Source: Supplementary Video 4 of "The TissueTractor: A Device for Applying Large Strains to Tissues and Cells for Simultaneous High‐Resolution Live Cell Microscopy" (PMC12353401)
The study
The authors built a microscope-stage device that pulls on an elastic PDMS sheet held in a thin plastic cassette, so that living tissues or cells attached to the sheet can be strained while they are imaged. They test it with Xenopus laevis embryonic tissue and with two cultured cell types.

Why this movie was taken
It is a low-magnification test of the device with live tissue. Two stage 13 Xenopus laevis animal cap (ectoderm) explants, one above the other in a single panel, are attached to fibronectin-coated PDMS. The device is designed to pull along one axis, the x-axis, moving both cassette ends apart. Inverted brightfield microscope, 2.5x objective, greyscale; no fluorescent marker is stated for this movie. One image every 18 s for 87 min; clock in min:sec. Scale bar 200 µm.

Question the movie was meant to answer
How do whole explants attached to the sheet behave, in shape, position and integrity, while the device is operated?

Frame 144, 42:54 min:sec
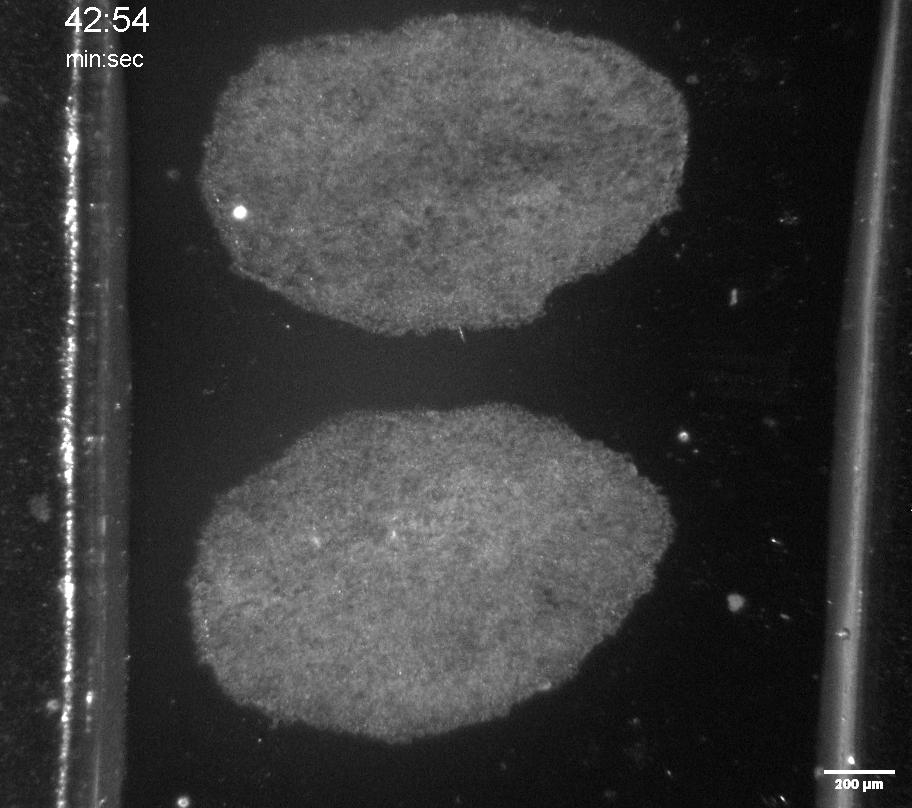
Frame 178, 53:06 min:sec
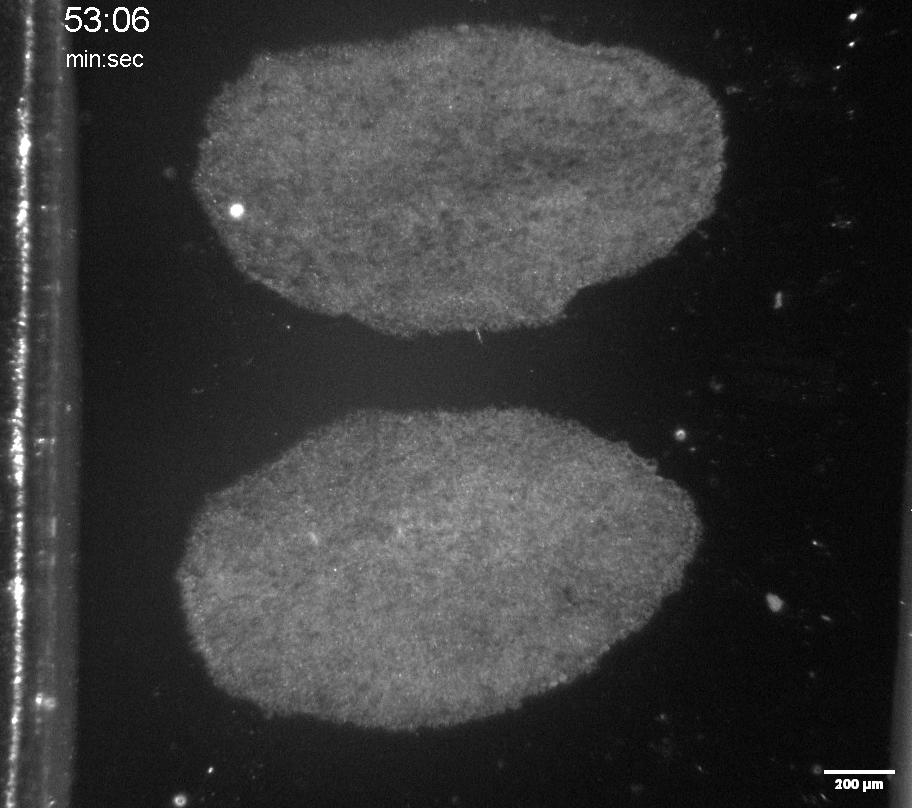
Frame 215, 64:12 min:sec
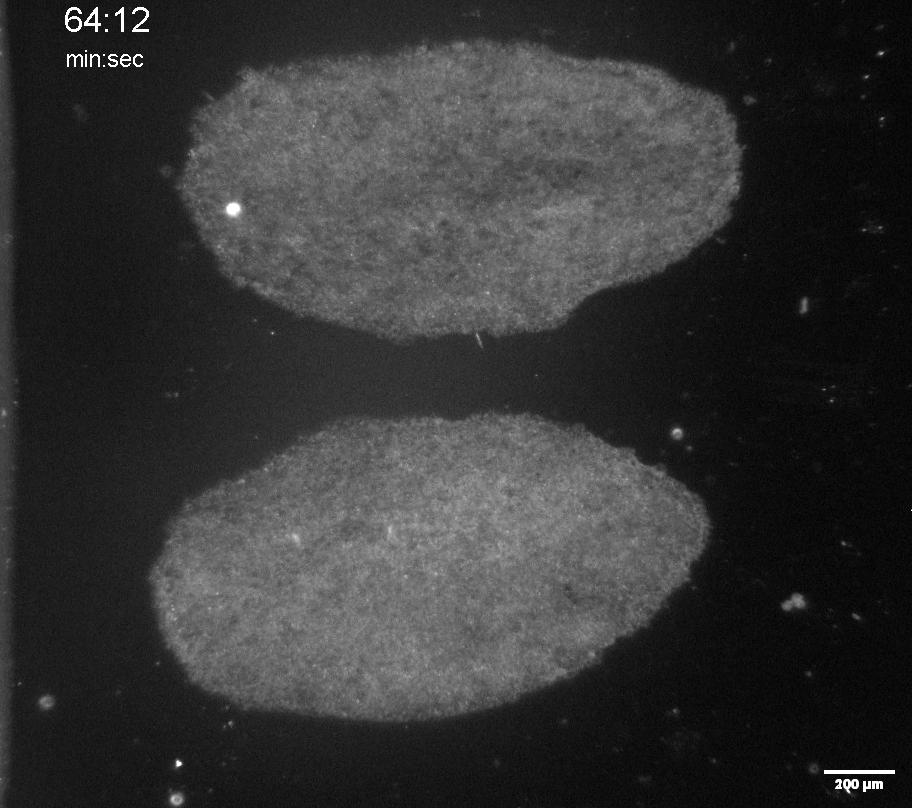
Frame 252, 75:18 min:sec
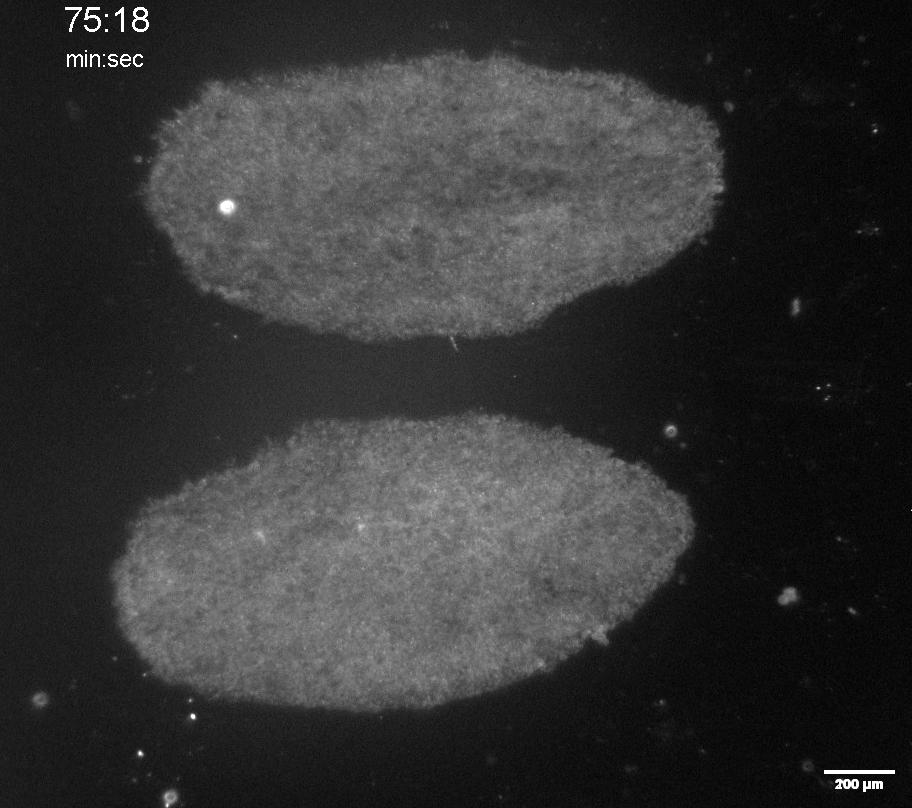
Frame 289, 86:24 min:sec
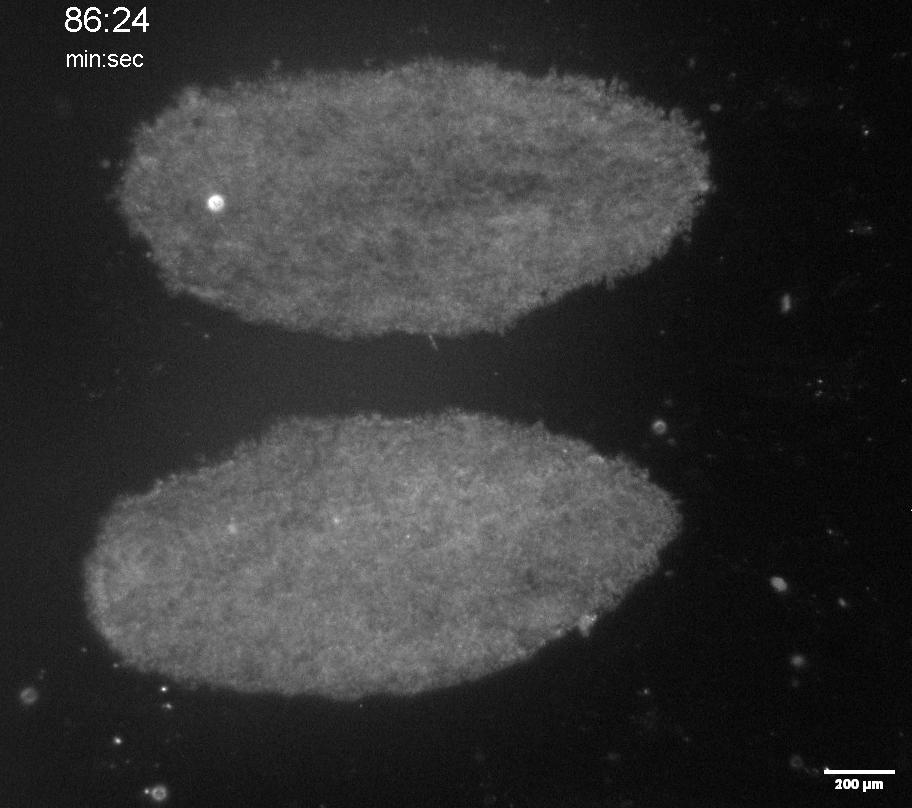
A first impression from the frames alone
Tissue stops following the stretching sheet and stops gaining area while the load is still applied. Seen in frames: until about 36 min, tissue patches and sheet specks separate almost equally. From about 43 min the upper explant lags, and by 64-75 min both do. In the last 11 min the interior takes up only about half of the sheet's stretch, narrows slightly more than the sheet and loses 1-2% of its area. Patches inside the tissue show the same shortfall, so it is not only an edge effect. Established knowledge: animal cap cells have contractile actomyosin cortices and renew their integrin adhesions. Inference: the lag could be slip, adhesion turnover or active contraction. Narrowing more than the sheet as well as lengthening less suggests drawing-in in both directions, which simple drag-limited slip along the pull would not predict. Main caution: sheet strain is uneven and read from few specks.

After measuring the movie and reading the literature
Stretched frog tissue lags behind its elastic sheet
Late in a slow stretch, the visible surface of both frog embryo explants in one movie narrows more than the rubber sheet carrying them and loses a little area, and one of the two clearly lengthens less than the sheet; the cause was not tested.

Two frog ectoderm explants ride on a rubber sheet that is slowly pulled. Does the tissue seen in the microscope follow the sheet?

What cannot be tested comes first. The sheet under the tissue is hidden, and there is no held-sheet, dead-tissue or myosin-inhibited control. The cause is therefore untested.

Many bright dots beside the explants are not on the sheet; they are fixed to the coverslip, camera or plastic shims. After removing them I fitted the sheet's motion and registered the texture inside each explant.

The boldest claim that survives is narrowing. In three contiguous windows from frame 179 on, tissue narrows more than the sheet in 6 of 6 explant-windows, with both a global and a local sheet fit. In the last 11 min both explants narrow about 4%, the sheet 2.2-2.9%. Interior area falls by 2.7% and 1.8%, while sheet area changes by between -0.3 and +1.2% depending on explant and fit. Outline area peaks near frames 211-231.

Axial lag is weaker. The upper explant matches the sheet over frames 21-101, falls behind between about 24 and 36 min, and ends at 1.1% against 3.5%. The lower ends at 2.3% against 3.1%, but a local fit gives the sheet 2.15%, so its last lag is not secure (5 of 6 windows lag locally).

Explant-sized regions hidden in the tissue-free bead movie were predicted to within 0.2 points along and 0.43 across the pull. Core and rim patches agree in the last window.

The explants differ in how the lag develops. In the upper one it stays near 1.6-3.5 points per interval while the sheet slows fivefold, as if a steady inward creep became visible. In the lower one the tissue takes up a roughly constant share, apart from 0.96 at frames 144-179, closer to incomplete transmission. Early on, the upper explant even narrows less than the fitted sheet. One tidy mechanism therefore does not cover both.

The face imaged is apical, so basal slip, shear between layers, recoil and contraction all remain open. Bumps exposed at the upper margin late on may be cells left behind; that is inference. The confocal explant also stops gaining area, without sheet markers.

Figure S8C quantifies explant strain by its caption; its image could not be opened. The nearest known result is the same tissue on PDMS: 35% sheet stretch gave 19.67% apical elongation, relaxing within 90 min (PMC6381790). What remains is a modest time-resolved case in two explants of one movie, and a caution against equating sheet strain with tissue strain.

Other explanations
1. Sheet inhomogeneity or interpolation error as main cause (about 20%; higher for the lower axial lag). For: the sheet shears, debonds, and strains more between the explants than above or below (about 4% against 2%); few specks on the left; lower axial lag absent in the local fit. Against: bead-movie error 0.43 points or less, while late excess narrowing is 0.7-2.4 points in 6 of 6 windows.

2. Active myosin-driven contraction as main cause (about 15%). For: shortfall in both axes in the upper explant, and tissue area falling in 2 of 2. Against: passive recoil gives the same sign; no inhibitor, held-sheet or dead control.

3. Slip or under-transmission proportional to stretch rate (about 10% alone). For: the lower explant's near-constant ratio. Against: the upper explant's falling ratio, and excess narrowing in both.

4. Device slowing alone (under 5%). It explains most of the fall in tissue strain rate but not a tissue-sheet difference.

5. Focus, magnification or drift (under 5%). Tissue and sheet share frames, and translation does not alter gradients.

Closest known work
Nearest, opened at passages: PMC6381790. Xenopus animal caps on fibronectin-coated PDMS: 35% sheet stretch gave 19.67% apical elongation, and with the sheet held, cell elongation returned close to unstretched by 90 min. Same: tissue, coating, under-transmission, relaxation on this time scale. Left as new: time-resolved tissue-minus-sheet strain in both axes during a slow ramp to about 1.8-fold, with excess narrowing and slight area loss in 2 of 2 explants.

PMC9395404, opened at passages: stretched MDCK II monolayers raise cortical contractility and lose excess area; a monolayer, probed by indentation.

PMC8292395, abstract only: NRK cells retract then extend sideways after release of cyclic stretch.

Source PMC12353401, opened: no tissue-sheet comparison found in the passages read.

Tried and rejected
Rejected: splices or duplicates; pure edge retraction; drift; interpolation as a full explanation. Not rejected for the lower explant: proportional under-transmission, and sheet unevenness behind its late axial lag.

Confocal last step has almost no strain in either axis (0.2/-0.1), so it probably reflects little or no sheet motion rather than tissue resistance.

Not usable: one run with no output; Figure S8 image; lower local fit at 101-144, no specks on the left. Literature searches: checks.

